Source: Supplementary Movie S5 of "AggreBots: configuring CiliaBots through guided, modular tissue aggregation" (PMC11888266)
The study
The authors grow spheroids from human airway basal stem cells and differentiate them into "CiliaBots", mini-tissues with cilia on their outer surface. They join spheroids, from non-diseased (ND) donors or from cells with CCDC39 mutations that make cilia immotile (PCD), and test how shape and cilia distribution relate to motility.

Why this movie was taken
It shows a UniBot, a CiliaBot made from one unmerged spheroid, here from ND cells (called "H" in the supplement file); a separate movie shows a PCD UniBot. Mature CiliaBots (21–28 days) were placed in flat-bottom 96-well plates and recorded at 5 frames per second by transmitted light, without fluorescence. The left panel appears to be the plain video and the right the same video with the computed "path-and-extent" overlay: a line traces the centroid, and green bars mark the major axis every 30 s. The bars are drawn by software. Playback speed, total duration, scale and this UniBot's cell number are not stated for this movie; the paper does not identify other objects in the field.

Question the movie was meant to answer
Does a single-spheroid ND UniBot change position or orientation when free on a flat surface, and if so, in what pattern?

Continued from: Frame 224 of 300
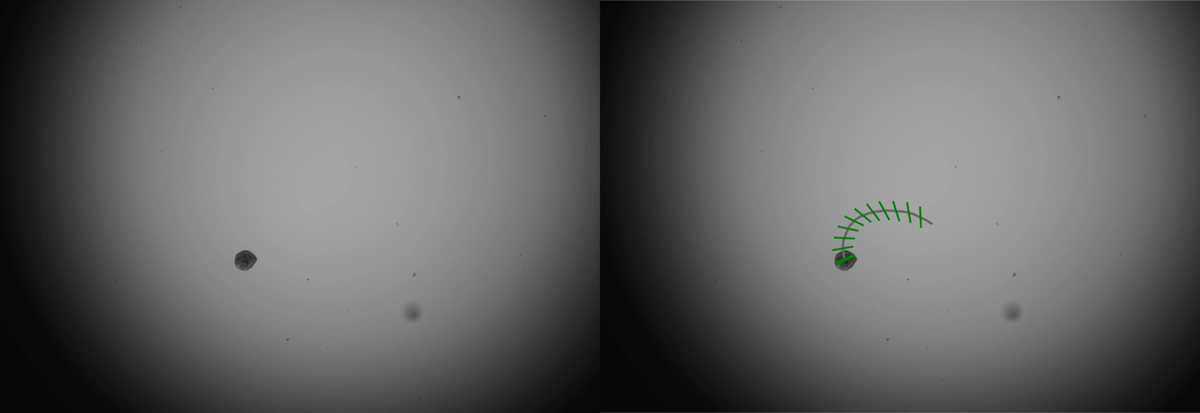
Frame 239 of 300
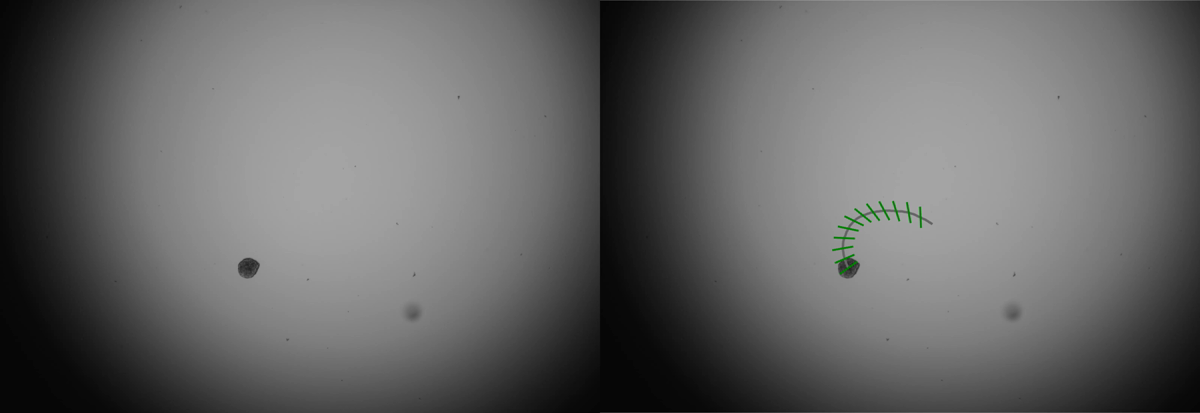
The UniBot's cilia still leave thrust and a torque of the same sense, now carrying the tissue along the returning limb of a hook-shaped path. It glides about 0.4 of its diameter in even steps, at the previous pace or marginally faster, so there is still no renewed loss of thrust. Travel now runs some 20 degrees past straight down, toward the side it started from, for a total heading change of roughly 135 to 145 degrees.

The blunt corner swings by about another 10 degrees in the same sense and stays nearly perpendicular to travel, while the outline holds. Heading and body therefore keep turning by matching amounts, as body-fixed thrust predicts, and the turn again suits a radius of about two diameters. The torque-to-thrust ratio thus seems settled after the tighter bend, probably because the same ciliated patches keep their net imbalance. Uneven floor drag or a swirling current could still contribute.

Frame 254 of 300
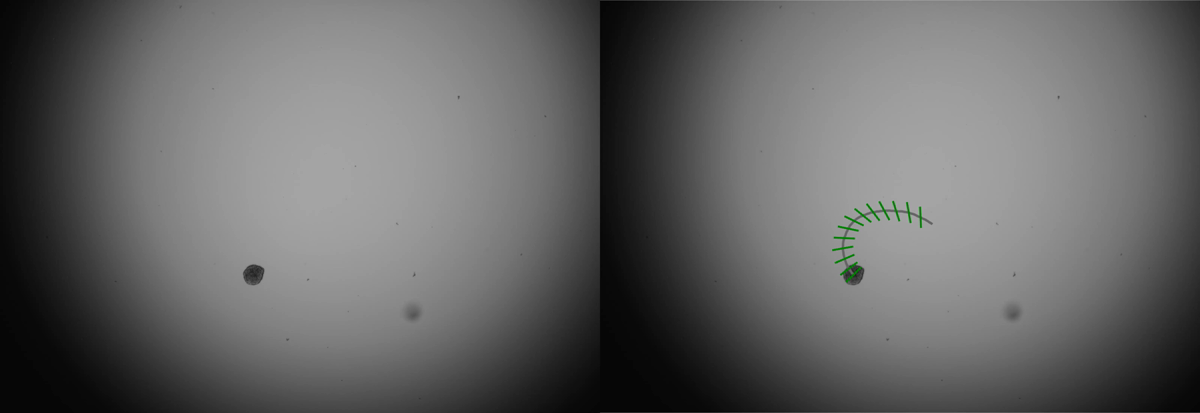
The UniBot's cilia still leave thrust and a torque of the same sense, and the tissue is now close to reversing its original direction. It glides about 0.4 of its diameter in even steps, with no pause and if anything slightly faster than before. Travel runs roughly 40 degrees past straight down, for a total heading change of about 160 to 165 degrees.

The blunt corner swings about 11 degrees the same way, as much as the heading, and keeps its place about ten degrees ahead of the perpendicular to travel. Body and direction of push are again turning as one. The turn suits a radius of about two diameters, so the same imbalance among ciliated patches probably still steers the tissue, perhaps with uneven floor drag. The margin shows no reshaping.

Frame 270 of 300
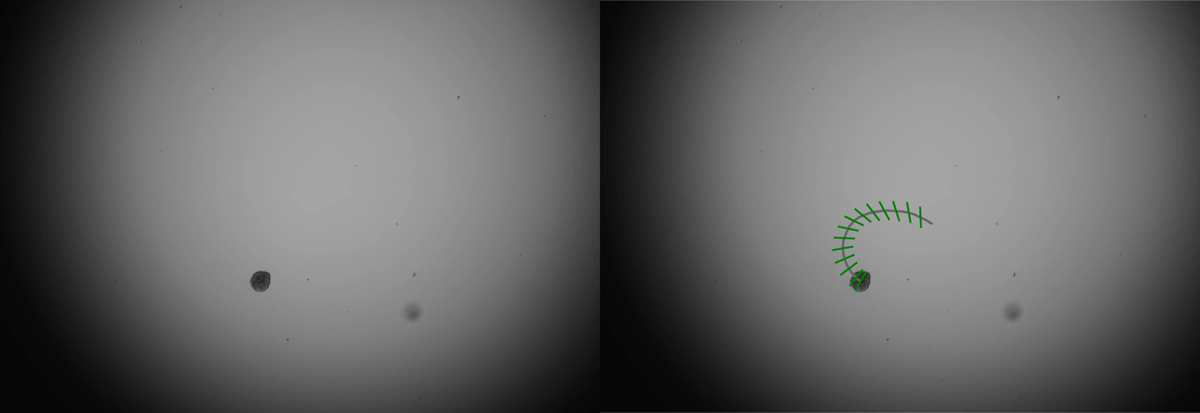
The UniBot's cilia still deliver thrust and a torque of the same sense, and the tissue has almost reversed its starting direction. It glides a little under half its diameter in even steps, slightly faster than in the previous interval. Travel runs about 45 to 50 degrees past straight down, for a total heading change of roughly 170 to 175 degrees.

The blunt corner swings about 12 degrees in the same sense and stays about ten degrees ahead of the perpendicular to travel. The corner points toward the inside of the curve. The same side of the tissue therefore keeps facing inward as it circles, as expected if one fixed pattern of ciliary push moves and turns it. Ciliated cells on the outer flank may drive the surface harder than those near the corner, though the movie does not show ciliation, and floor drag could contribute. The turn still suits a radius of about two diameters.

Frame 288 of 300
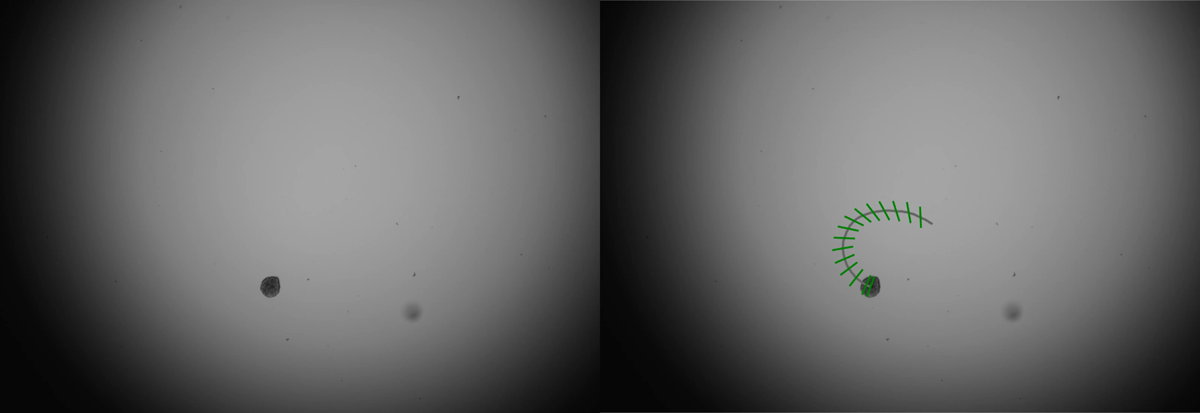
The UniBot's cilia have now turned the tissue almost all the way round. It travels about 60 to 65 degrees past straight down, roughly opposite to its first heading. It glides a little over half its diameter in even steps during this slightly longer interval, so its pace is at least that of the last one and about a quarter above the slowest middle stretch, though probably still a little below the initial speed. The earlier weakening was therefore largely reversible, which argues against progressive energy depletion or lasting loss of cilia. It fits better with a temporary change in how ciliary pushes cancel, or in drag against the well floor.

The blunt corner swings about 11 degrees in the same sense and still faces the inside of the curve, while the outline holds. The turn again suits a radius of about two diameters, and body rotation and speed are both higher than in the slow middle stretch, as expected if the same body-fixed ciliary pattern drives both.

The prominent specks stay put, but the faint one inside the curve has drifted more than a diameter since the start and moves faster now that the tissue is nearer. That could be flow driven by the cilia. Another faint speck, some 13 diameters away, also moves steadily, at about two thirds of the tissue's speed, which is too far for ciliary flow to be a likely cause. A current in parts of the medium is therefore not excluded.

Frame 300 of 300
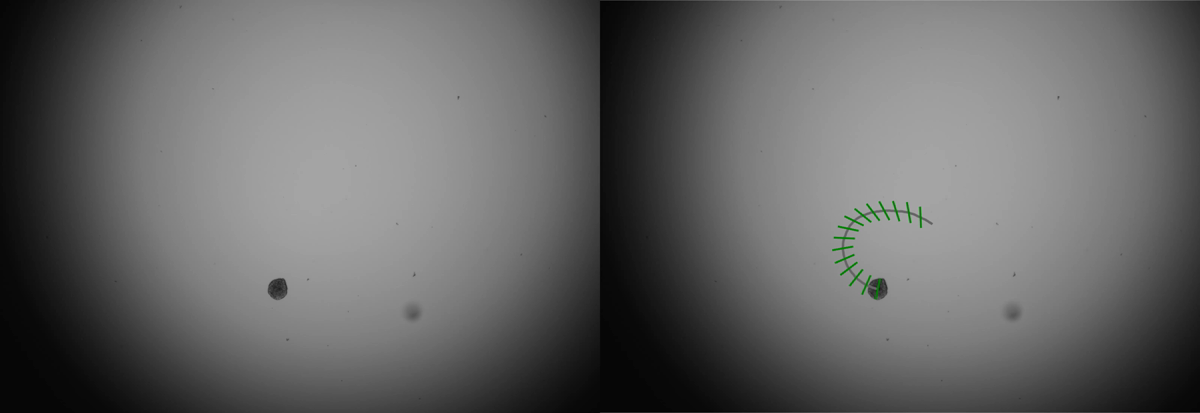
The UniBot's cilia keep supplying thrust and a torque of the same sense through to the end of the movie, so the tissue has now turned slightly past the reverse of its starting direction. It glides a little under 0.4 of its diameter in even steps, matching the last pace over a shorter interval. Travel runs roughly 70 to 75 degrees past straight down, for a total heading change of about 195 to 200 degrees. The blunt corner swings about seven degrees, some 175 in all, and still faces inside the curve, and the margin shows no reshaping.

This single-spheroid ND tissue therefore both travels and reorients, tracing a smooth hook that does not close into a circle. Body and heading turned together for about half a revolution, with the heading gaining only some 20 degrees on the body, which makes a largely body-fixed imbalance among ciliated patches the likeliest cause and a straight current a poor explanation. The face in view stays the same throughout, so the tissue glides and pivots rather than rolling along. Floor drag or local currents remain possible. Because cilia are unresolved here, attributing the motion to them needs the PCD comparison.

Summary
The UniBot is a ball of human airway epithelium. In such tissue, dynein-driven cilia push on the fluid, so uneven ciliary placement or alignment should leave net thrust and torque. Cilia are not resolved here, so this is the likely mechanism rather than a seen one.

By the 30 s bars, the movie covers about 7.5 min. For about the first 2 min (to frame 74) the tissue glides at roughly 0.6 of a diameter per 30 s on a gently bending path, with a radius of three to four diameters. It then slows gradually, by about a quarter, and is slowest around 4 min (frames 149–181), while the path tightens from about frame 113 to a radius of about two diameters. It then regains nearly all its speed and curls back at much the same radius.

It travels about eight diameters in all and ends about four from its start, having turned its heading by nearly 200 degrees and its body by about 175. It never visibly pauses, reshapes or rolls over, and its blunt corner rotates with its heading, as largely body-fixed propulsion predicts.

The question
Yes. This single-spheroid ND UniBot changes both position and orientation, following a smooth hook-shaped path of slightly more than half a turn, always in the same sense. The movie answers this clearly for this individual. Frames 1 and 74 show travel, 132–166 the tighter bend, and 224 and 300 the return. In the plain panel the blunt corner swings about half a revolution from frame 1 to 300, so reorientation does not rest on the software axis, which is unreliable on a round body.

The cause is answered only partly. In the paper's PCD UniBot movie (S6) the spheroid neither travels nor turns measurably, which supports ciliary propulsion. That is another spheroid in another well, however, and it might simply be stuck, so local currents and uneven floor drag are not excluded here. One spheroid cannot show what is typical, and the path never closes into a circle.

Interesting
First, the blunt corner faces the inside of the curve throughout and turns with the heading, but not rigidly: it starts about ten degrees behind the perpendicular to travel and ends about ten or more ahead, mostly shifting between frames 132 and 209. The outer flank may push harder, or the corner may carry fewer working cilia. In related airway-cell biobots, circular movement goes with more polarised cilia coverage (PMC10811512). I am confident of the shared turn, much less of the cause. Staining acetylated tubulin after tracking, or mapping flow around a held spheroid with beads, would test it.

Second, slowing accompanies the tighter turning, yet speed later recovers without the path opening out again, because the body then rotates faster too. The outline stays the same and the interior pattern changes only gradually, so a large roll is excluded, though a tilt of a few degrees is not. Altered cancellation among ciliary pushes or changing contact drag are likelier. Side-view imaging, surface-marked cells and a low-adhesion floor would separate these.

Third, the prominent specks stay put, even one within about one and a half diameters of the final position, and are probably stuck to the floor. A faint speck inside the curve instead drifts about one and a half diameters and speeds up as the tissue comes nearer, which could be ciliary flow. Another, some 13 diameters away, moves at about two thirds of the tissue's speed, probably too far for that, so the medium is not wholly still. Suspended tracer beads at several heights, with immotile PCD spheroids alongside, would separate ciliary flow from a background current.

